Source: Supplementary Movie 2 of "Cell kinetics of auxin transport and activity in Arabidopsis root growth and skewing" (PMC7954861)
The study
The authors switch on synthesis of the hormone auxin in chosen cell types of living Arabidopsis seedling roots, using estradiol-inducible YUC1 and TAA1, and follow single nuclei in 3D over time.

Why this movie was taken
It shows the nucleus-detection step of the image analysis, side by side for all lines. Red is 35S:H2B-RFP (nuclei); each gray dot is a nucleus detected by the software. Seven panels, left to right: Con (pWOX5 line without estradiol), then estradiol-treated (5 µM) lines named by promoter: pWER (epidermis), pSCR (endodermis), pSHR (stele), pAPL (phloem), pWOX5 (quiescent centre), pCLE40 (columella and differentiated stele). Confocal stacks of 30 slices, four tiles covering meristem, elongation and differentiation zones, about 8.75 min apart. The printed clock runs from 0 to 5:41:54; zero is 20 min after estradiol. Scale bar 200 µm. The colour bar is labelled Time; its use in this movie is not explained.

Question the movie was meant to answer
Does making auxin in different cell types change how root nuclei move and how the root grows over about 6 h, and do the lines differ?

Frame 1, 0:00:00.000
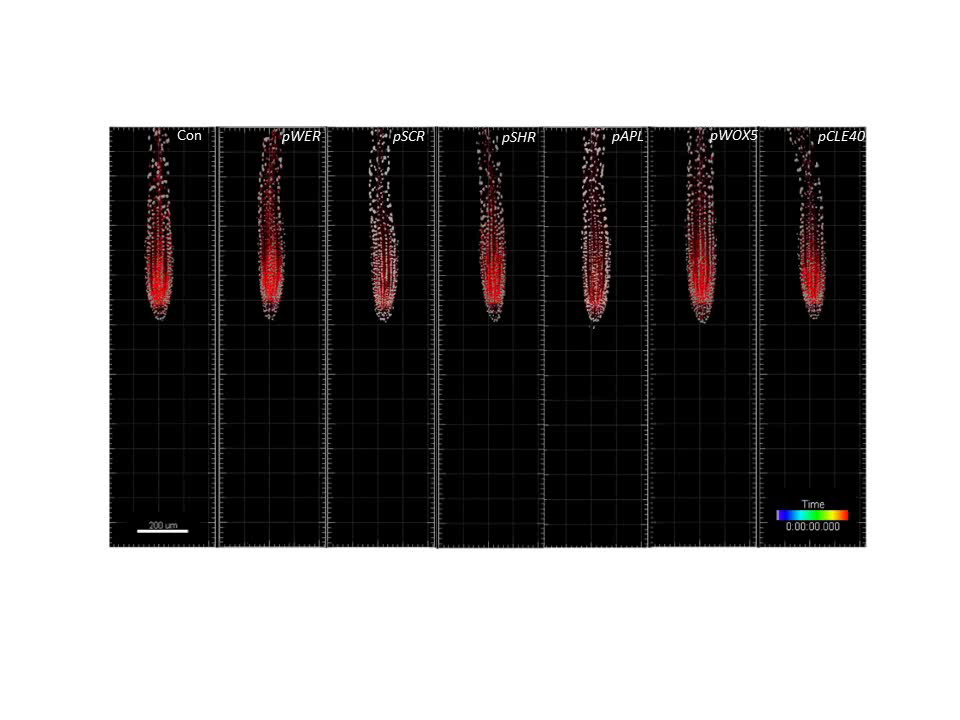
An Arabidopsis root grows from its tip: meristem cells divide around the quiescent centre, and their daughters then elongate and differentiate further shootward, pushing the meristem and its cap forward. The H2B-RFP nuclei show this gradient in all seven roots. They are packed in long files near the tip, where cells are short and dividing, and lie farther apart shootward, where each nucleus sits in a longer cell.

Auxin, concentrated around the quiescent centre by PIN transporters, sustains the meristem, while in elongating cells excess auxin is known to inhibit growth within minutes. In six lines, estradiol turns on TAA1, which converts tryptophan to indole-3-pyruvate, and YUC1, which converts that to auxin. The experiment asks whether the producing tissue matters, given that transport can carry auxin elsewhere.

At clock zero, 20 minutes after estradiol, the roots look alike: tapered, nearly straight, with tips at similar levels. Transcription and translation have probably only begun to supply enzyme, so this serves as a near-baseline, though one frame cannot reveal growth rate. H2B-RFP is weaker in the pSCR and pAPL meristems, probably reflecting transgene expression or imaging differences, since RFP marks chromatin and does not report auxin.

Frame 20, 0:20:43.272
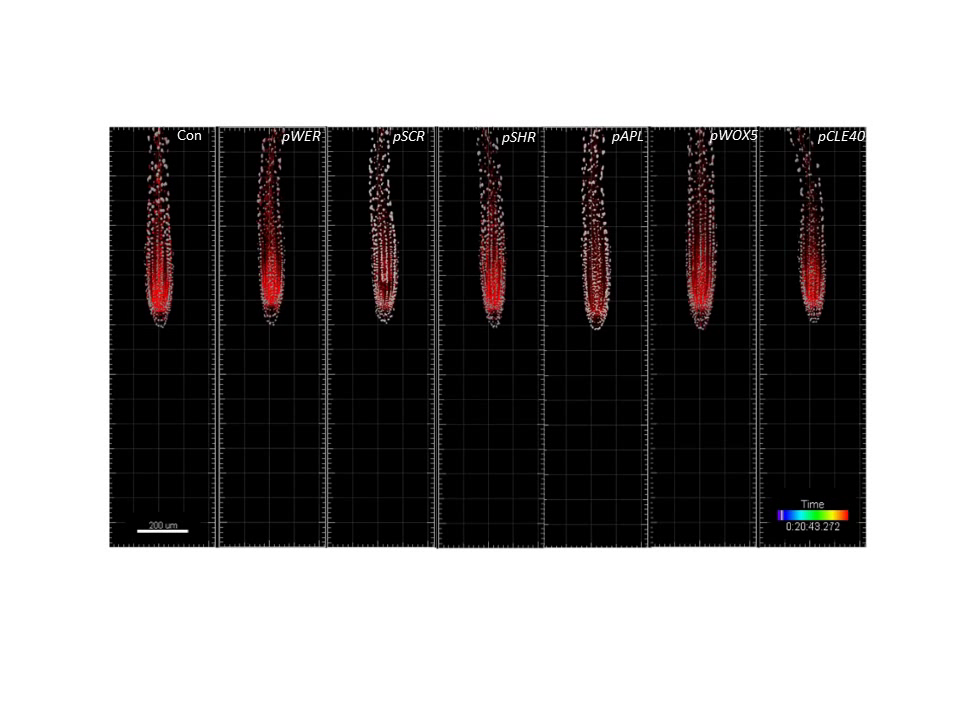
The roots are still growing. In the control and in pWER, pSHR, pAPL and pWOX5, the tip has advanced by roughly 20-30 µm in 20 minutes. The meristem and cap move forward as a unit with little change in shape, as expected if water uptake and wall loosening in the elongating cells behind are pushing them. Division alone adds little length on this timescale.

The pSCR and pCLE40 tips advance less, about 5 and 15 µm. By now, about 40 minutes after estradiol, these lines could be making some auxin, and the fast TIR1/AFB response could slow elongation. But both tips move faster at the end of this interval than at its start, pSCR from almost no movement at all, which is the opposite of a growing inhibition. A slow start after mounting, or different starting vigour with one root per line, explains the lag better. No root bends appreciably.

In pAPL, the one or two nuclei first detected ahead of the cap are no longer separate. They were probably loosely attached cap cells or false detections, so I measure growth from the main body of the tip.

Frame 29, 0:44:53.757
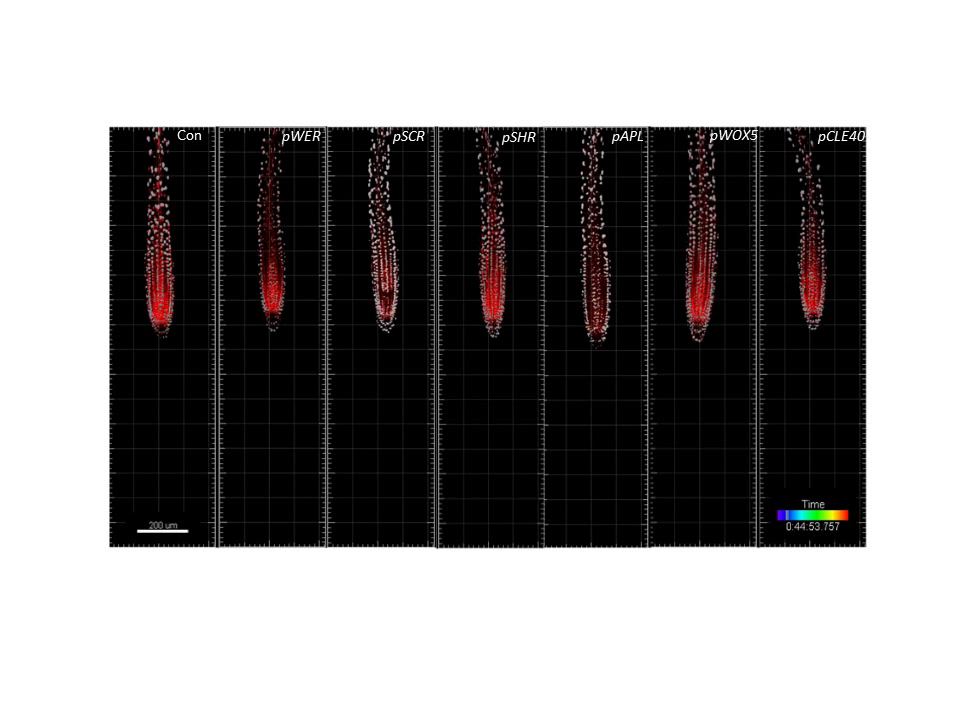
The elongation zones keep driving all seven tips forward, with no general growth arrest about 65 minutes after estradiol. Over these 24 minutes the control and pWOX5 each advance roughly 45 µm, about 1.75 µm/min, and pSCR and pSHR about 35, so pSCR has overcome its slow start. pAPL is the fastest root at about 65 µm, while pWER and pCLE40 lag at roughly 25-30 µm.

Extra auxin in the epidermis, the main growth-limiting tissue, could explain a slower pWER, and phloem-made auxin may not yet reach elongating cells at inhibitory levels. Both are guesses: pWER is only holding close to its earlier rate, and with one root per line, differences in vigour remain an equally good explanation. The meristems keep their files and taper, and no root makes a clear bend.

H2B-RFP dims in pAPL and shootward in pWER, yet the nuclei are still detected there. Histone-bound RFP is normally stable, so focus or bleaching is likelier than nuclear loss or an auxin response.

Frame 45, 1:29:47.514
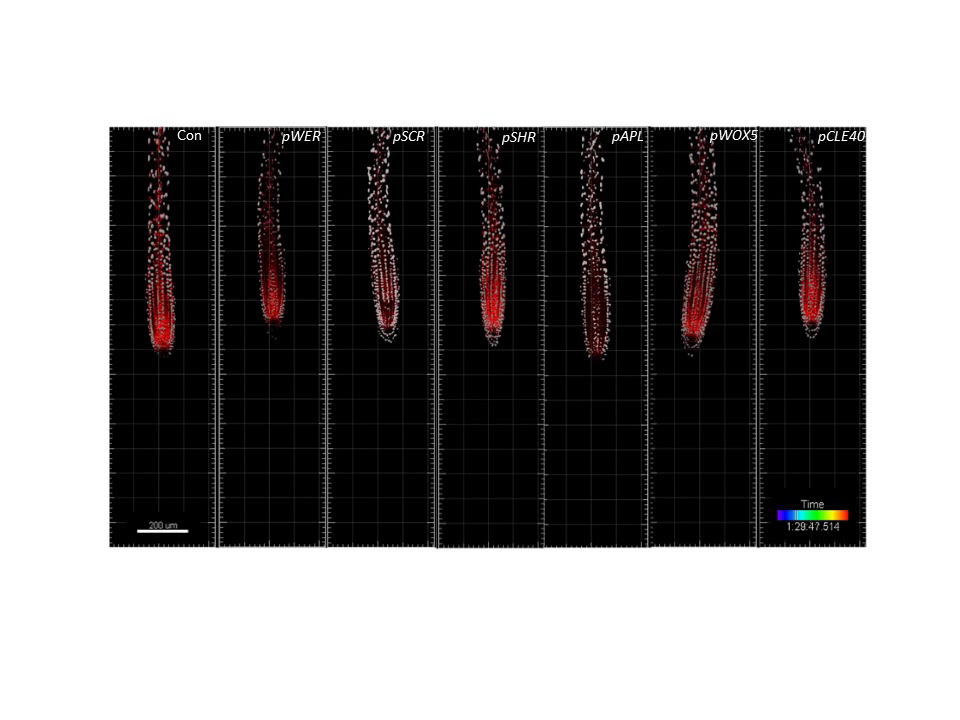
The elongation zones of the control and the treated roots now diverge: the control speeds up while all six estradiol-treated tips lose speed. The control advances about 90 µm in 45 minutes, 2.05 µm/min against 1.75 before. pWOX5 gains about 60 µm, pSCR 40, and pSHR, pCLE40 and pWER about 30, so these five run at roughly half to four-fifths of their previous rates. By about 110 minutes after estradiol, enough auxin may have been made and transported to restrain elongating cells, probably through TIR1/AFB signalling.

pAPL gains about 80 µm. It has dropped from an unusually fast 2.5 to about 1.85 µm/min, still close to the control, so this is weak evidence for inhibition. In the control and pAPL the cap nuclei are dropping out of detection, so the advance of the meristem is the safer measure. The control had no estradiol, so an effect of estradiol itself or root-to-root variation remains possible.

The pWOX5 root gradually leans, its tip shifting sideways as its shootward part moves the other way. Unequal elongation of its two flanks could do this, but so could passive pivoting. The meristem files persist in every line.

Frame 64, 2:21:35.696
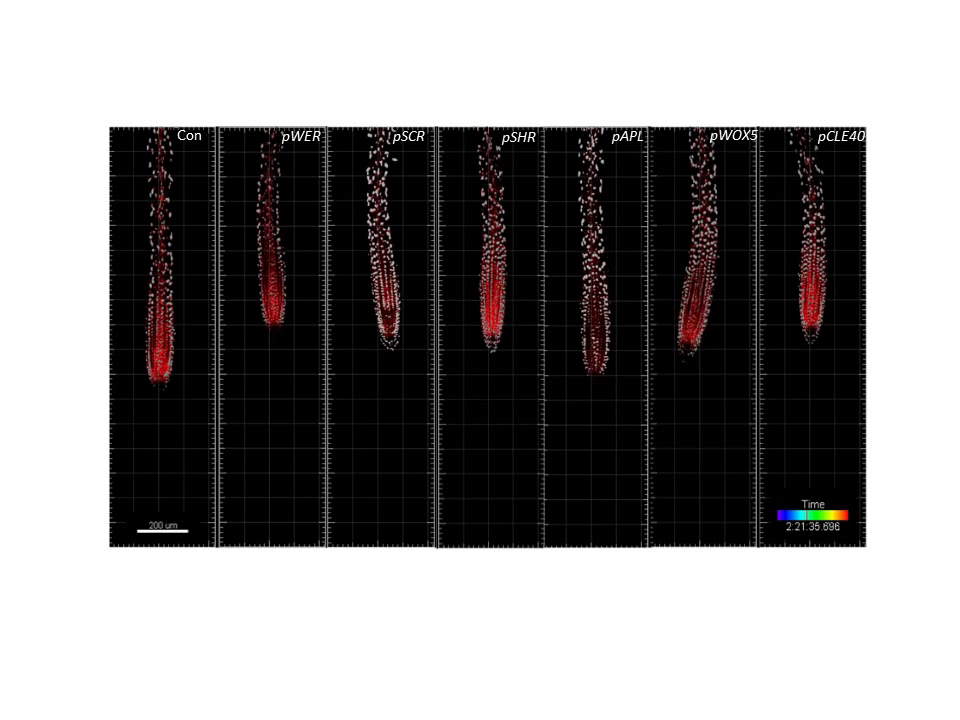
The elongation zones now separate the lines clearly: the control keeps accelerating while five auxin-producing roots slow sharply. The control advances about 125 µm in 52 minutes (2.4 µm/min, up from 2.05), and behind its meristem the widely spaced nuclei extend further tipward, as expected when cells lengthen. pSCR and pWOX5 gain only about 30 µm, pSHR and pCLE40 about 20 and pWER about 16. By about 160 minutes after estradiol, auxin made in epidermis, endodermis, stele, quiescent centre or columella has probably spread through transport to elongating cells, where it is known to raise wall pH and repress elongation [PMC10264606]. Their meristem files persist, so a loss of meristem does not explain the slowing. In the companion recording of these same roots, the auxin-response reporter DR5:VENUS has come on shootward of the meristem in pSHR but hardly in the others. Growth thus falls before the reporter shows a response, as expected if VENUS lags or the first inhibition is non-transcriptional.

pAPL is the exception, gaining about 70 µm (1.3 µm/min). It is still slowing, but far less than the other five. Phloem supply may be weaker or retained in the vasculature, but a single root cannot settle that.

The pWOX5 root now curves just behind its meristem. That favours unequal flank elongation over the passive pivoting I considered.

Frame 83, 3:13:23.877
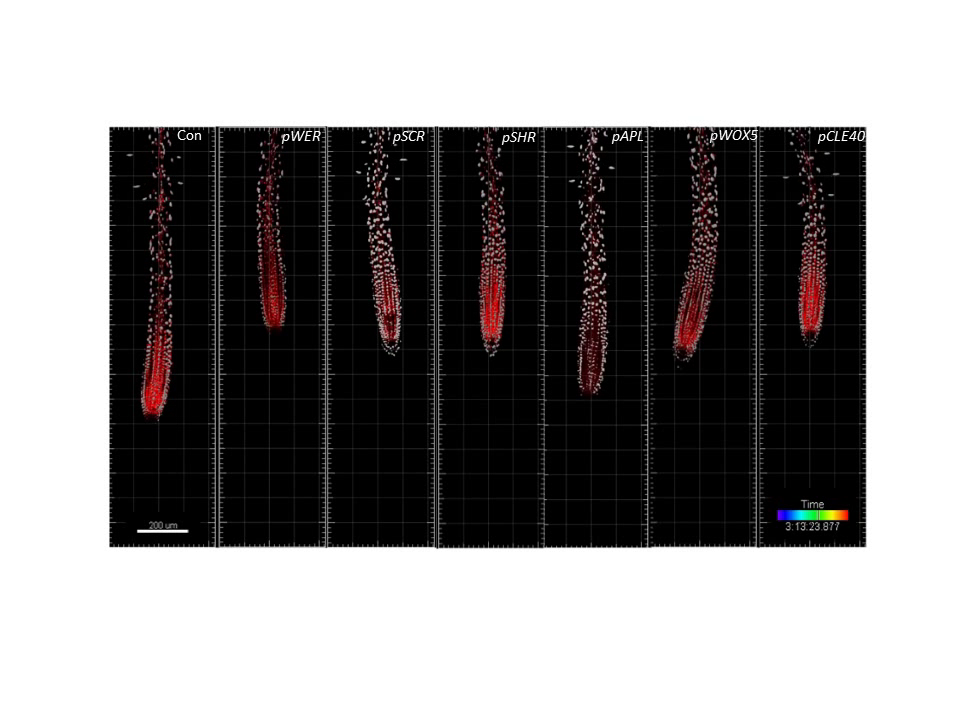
Differentiating epidermal cells are now growing root hairs, with their nuclei probably migrating out into them. In control, pSCR, pAPL and pCLE40, nuclei appear clear of the root flank in the shootward zone, where hairs normally form; pSCR already had one. The control has them without induced auxin, so they are not a specific auxin response. The nearest lie about 850 µm behind the tip in control and pAPL, but about 600 µm in pSCR and pCLE40. This would fit epidermal cells maturing on schedule after elongating less.

The growth split widens. The control gains about 130 µm in 52 minutes (2.5 µm/min, its plateau) and pAPL about 75, while pWOX5 gains 20-25, pSCR about 20, pSHR and pCLE40 about 15, and pWER about 11. Elongation is therefore strongly suppressed, not fully arrested, and the persisting meristem files still argue against meristem loss. In the companion recording DR5:VENUS is now on shootward in pSHR, pWER, pWOX5 and pCLE40, but not in the control or pAPL. That pAPL root showed hardly any DR5 even around its quiescent centre at the start, so its silence is weak evidence of low auxin.

The control and pAPL tips now begin to veer sideways too, the same way as pWOX5. Such curvature does not require induced auxin; ordinary skewing or unequal flank growth could produce it.

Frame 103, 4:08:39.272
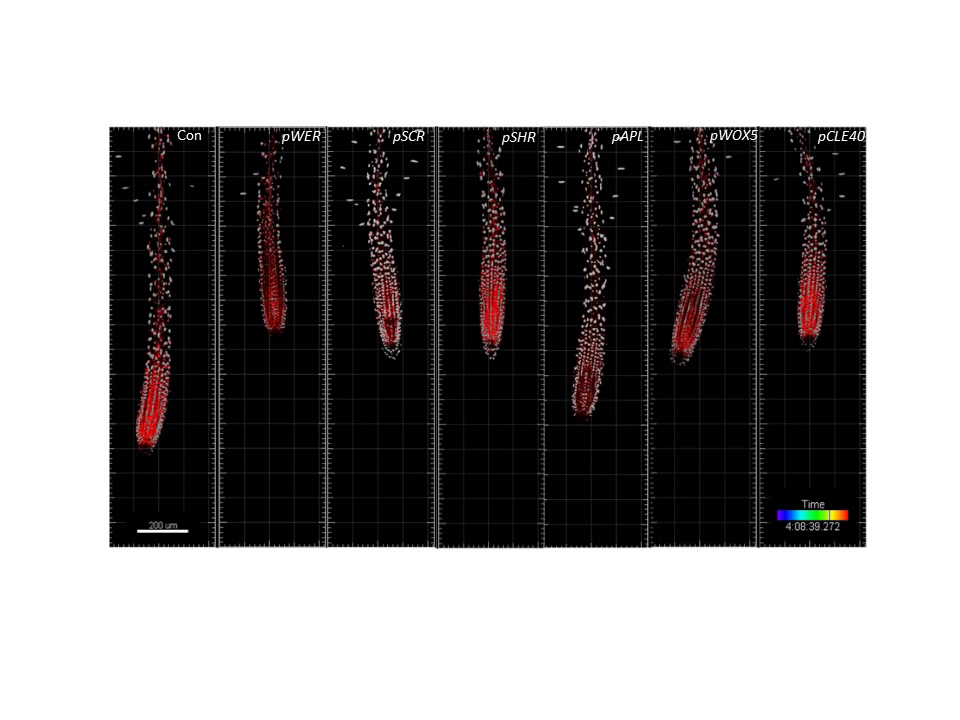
Root hairs now appear closer to the tip in the growth-inhibited roots, suggesting that epidermal differentiation continues while elongation is suppressed. pWER and pWOX5 gain hair-type nuclei beyond the flank, about 550 and 800 µm behind the tip, and pSCR adds several more. Earlier hair nuclei in control, pAPL and pCLE40 move about 35-75 µm farther out at nearly fixed positions along the root, as expected if they follow growing hair tips from cells that have stopped elongating. This supports migration into hairs. Auxin is known to promote hair growth, but these outward rates do not show an increase over the control, whose nuclei move at least as far.

Over 55 minutes the control tip advances about 120 µm (2.3 µm/min, now just below its plateau) and pAPL about 85, so pAPL is regaining speed. pSCR and pCLE40 gain about 15, and pWER, pSHR and pWOX5 about 10 or less; pWOX5 has lost its earlier advantage in speed.

The pAPL and control tips keep curving the same way as pWOX5. This favours shared skewing or a common gravity or contact cue over a specific auxin effect.

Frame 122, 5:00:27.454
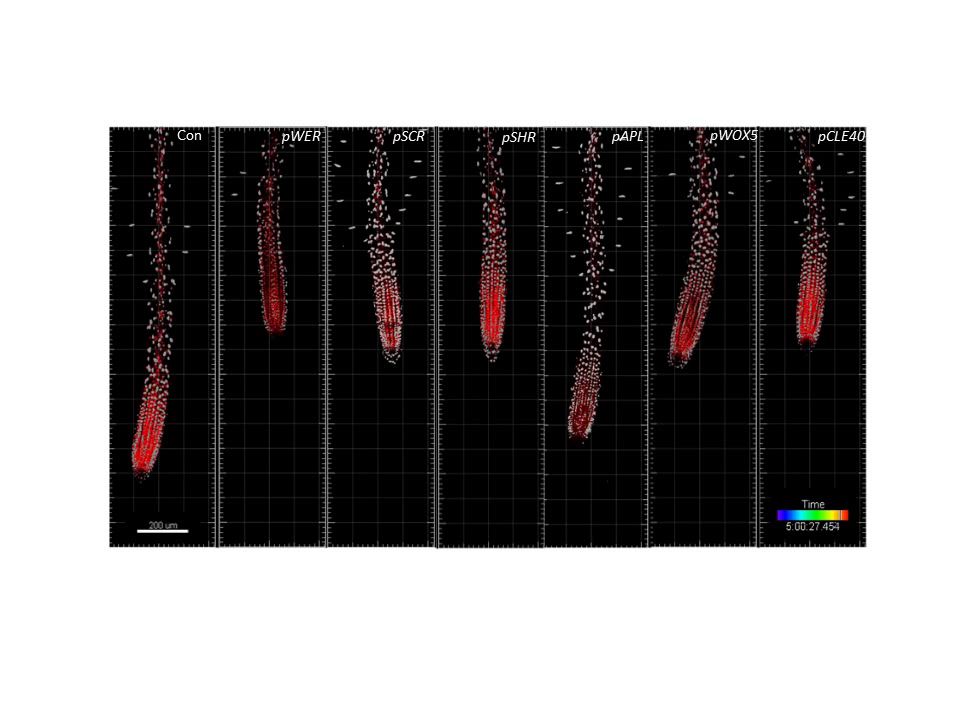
The two longest roots still elongate, while the five strongly inhibited ones mature almost in place. Over 52 minutes the control tip advances about 100 µm (1.9 µm/min, down from about 2.3) and pAPL about 90 (1.75 µm/min). pAPL thus goes on regaining speed slightly as the control declines, and the two rates draw close. pSCR and pCLE40 gain about 15 µm, and pWER, pSHR and pWOX5 less than 10. Their meristem files persist, so the block still appears to lie mainly in elongation.

Epidermal cells meanwhile form hairs progressively tipward. In control, new hair-type nuclei leave the flank at about 850-900 µm from the tip, so hair formation keeps pace with tip advance. In pCLE40 the nearest now lies about 500 µm behind the tip, and in pWOX5 and pAPL about 650. Slow displacement explains pCLE40 and pWOX5 well, but not the fast-growing pAPL; there, auxin-promoted hair initiation is possible, though natural variation remains likely with one root. pSHR still shows no clear hair nuclei, so the pattern is not universal.

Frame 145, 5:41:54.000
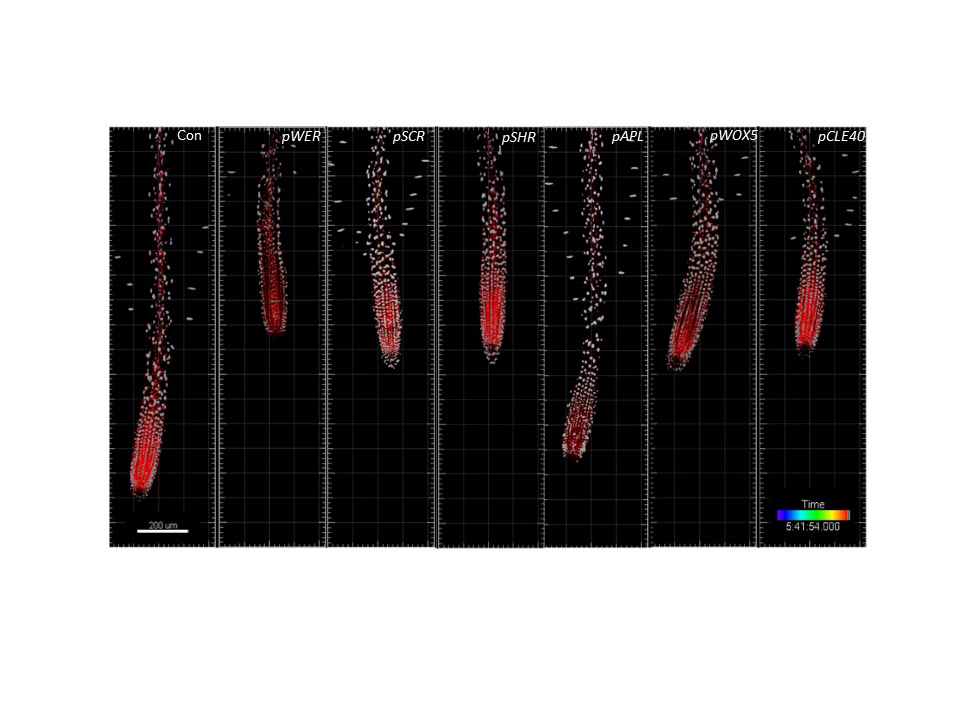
Elongation in the control and pAPL has converged, while the other five roots remain nearly stalled. Over 41 minutes the control tip advances about 75 µm (1.7 µm/min, slower again) and pAPL about 70. The control's decline cannot come from induced auxin; imaging stress or a natural fluctuation may explain it. pSCR and pCLE40 gain about 15-20 µm, slightly faster than before, and pWER, pSHR and pWOX5 only about 5. With no substantial recovery and the meristem files intact, auxin supply probably still outpaces its removal and sustains the block in elongating cells.

Hair cells keep growing: in control, established hair nuclei move 45-75 µm farther out, and new ones leave the flank about 700 µm behind the tip. pAPL's nearest is now at a similar distance, which weakens my suggestion that auxin advanced its hair initiation. In pSCR and pCLE40, hairs form about 450-520 µm behind the tip, consistent with maturation continuing without displacement. pSHR still shows none.

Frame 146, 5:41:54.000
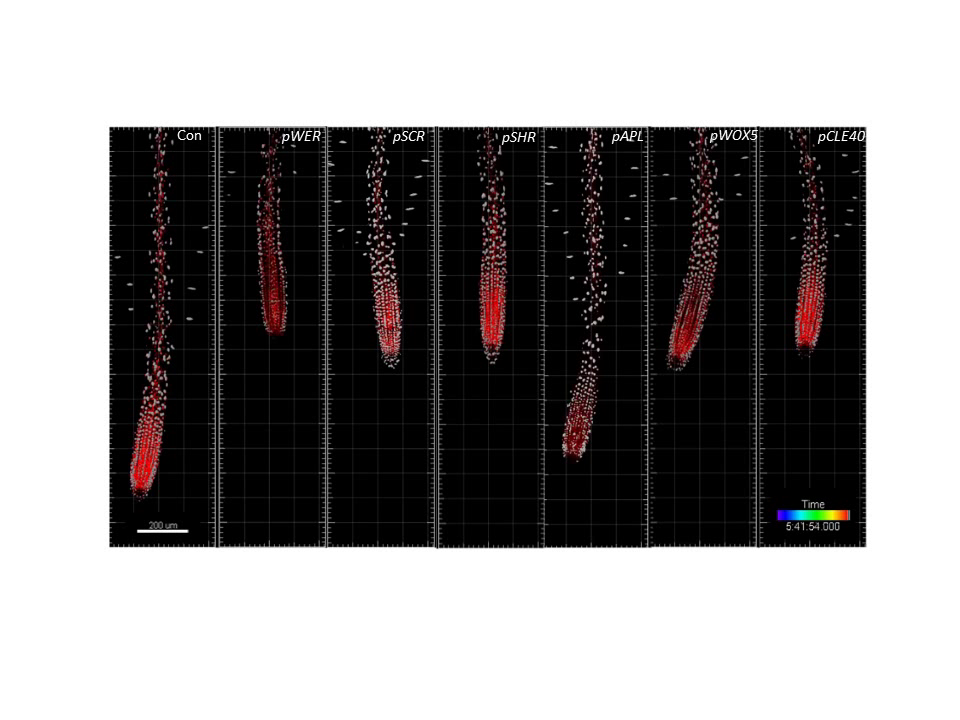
No biological time passes here: the clock stays at 5:41:54, about six hours after estradiol, and no nucleus or tip moves in any line. The stillness of the control and pAPL is therefore not growth arrest.

This endpoint shows the accumulated effect of the different elongation rates. From similar starting levels, the control meristem has ended about 600 µm and pAPL about 470 µm beyond pWER, while the other four lines finish only about 30-80 µm beyond it. Auxin made in epidermis, endodermis, stele, quiescent centre or columella is thus associated with strong growth inhibition, probably because transport carries it to elongating cells. In the companion recording all five of these roots end with DR5:VENUS on shootward of the meristem, while the control and pAPL do not. Phloem-made auxin may be weaker or better retained, though that pAPL root barely showed the reporter even at the start. The meristem files remain in all seven roots, still pointing to elongation as the main target. Neither auxin levels nor transport are visible here, and one root per line cannot separate promoter strength from tissue identity.

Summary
A root advances when cells leaving the meristem elongate and push the tip forward. At clock 0, 20 min after estradiol, the seven roots look alike, with meristem nuclei in dense files. By 0:45 all tips have advanced. By 1:30 the control has sped up to about 2 µm/min while all six auxin-producing lines have lost speed, pAPL only from an unusually fast start. By 2:22 five lines have slowed sharply while the control runs at about 2.4 µm/min. From 3:13 to 5:42, pWER, pSCR, pSHR, pWOX5 and pCLE40 creep forward, while pAPL rises from its low of 1.3 to about 1.7 µm/min and meets the control's declining rate. Total advance is about 710 µm in the control, 570 in pAPL, and 125-200 in the others. Induced auxin probably reaches elongating cells by transport and restrains them through TIR1/AFB signalling. Neither is imaged here, but in the companion recording of the same roots DR5:VENUS comes on shootward in pSHR from about 2:00-2:20, then in the other four inhibited lines by about 3:40, after growth has already slowed, and never in the control or pAPL. The meristem files persist, so meristem loss does not explain the early slowing, although division was not measured. Hair-cell nuclei leave the root flank in several lines by 3:13, showing that differentiation continues.

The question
Partly answered. Comparing 0:00 or 0:45 with 3:13, 5:00 and 5:42 shows that nuclei in five lines are carried forward far less than in the control, and that pAPL is at most mildly inhibited. The producing line therefore matters, but one root per line cannot separate tissue identity from promoter strength, induction speed or vigour, and the control lacked estradiol. pAPL may simply make little auxin: its root shows hardly any DR5 even at the quiescent centre from the start, so the silent reporter cannot settle this. Differences among the five inhibited lines are too small to rank. Cap nuclei drop out of detection in several roots, so advance is best read from the meristem. The dots carry no track identities, so individual nuclear speeds, divisions and twisting cannot be judged.

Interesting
1. Hair nuclei appear nearer the tip in pSCR and pCLE40 (about 450-520 µm at 5:42) than in control (about 700). Cells may mature on schedule without being displaced, or auxin may promote hair initiation. I am confident of the positions, unsure of the cause; pSHR shows no clear hairs. Tracking cell age and length with a hair-fate reporter, in replicates, would separate these.

2. Control, pWOX5 and pAPL curve the same way: pWOX5 leans from 0:45-1:30, the other two from 2:22-3:13. This could be skewing, or a shared gravity or contact cue; the curvature itself is clear. The other inhibited roots shift sideways little, but they also advance little, so lost skewing cannot be told from lost growth. Rotating the mount and tracking epidermal file twist would test it.

3. Nuclei ahead of the meristem become sparse in pWER, pAPL and also the untreated control by 3:13 but persist in pSCR and pSHR. Since the control shows it too, induced auxin is not required. Cap-cell shedding is possible, but focus drift or failed detection is more likely. A cap marker, a membrane dye and deeper stacks would decide.

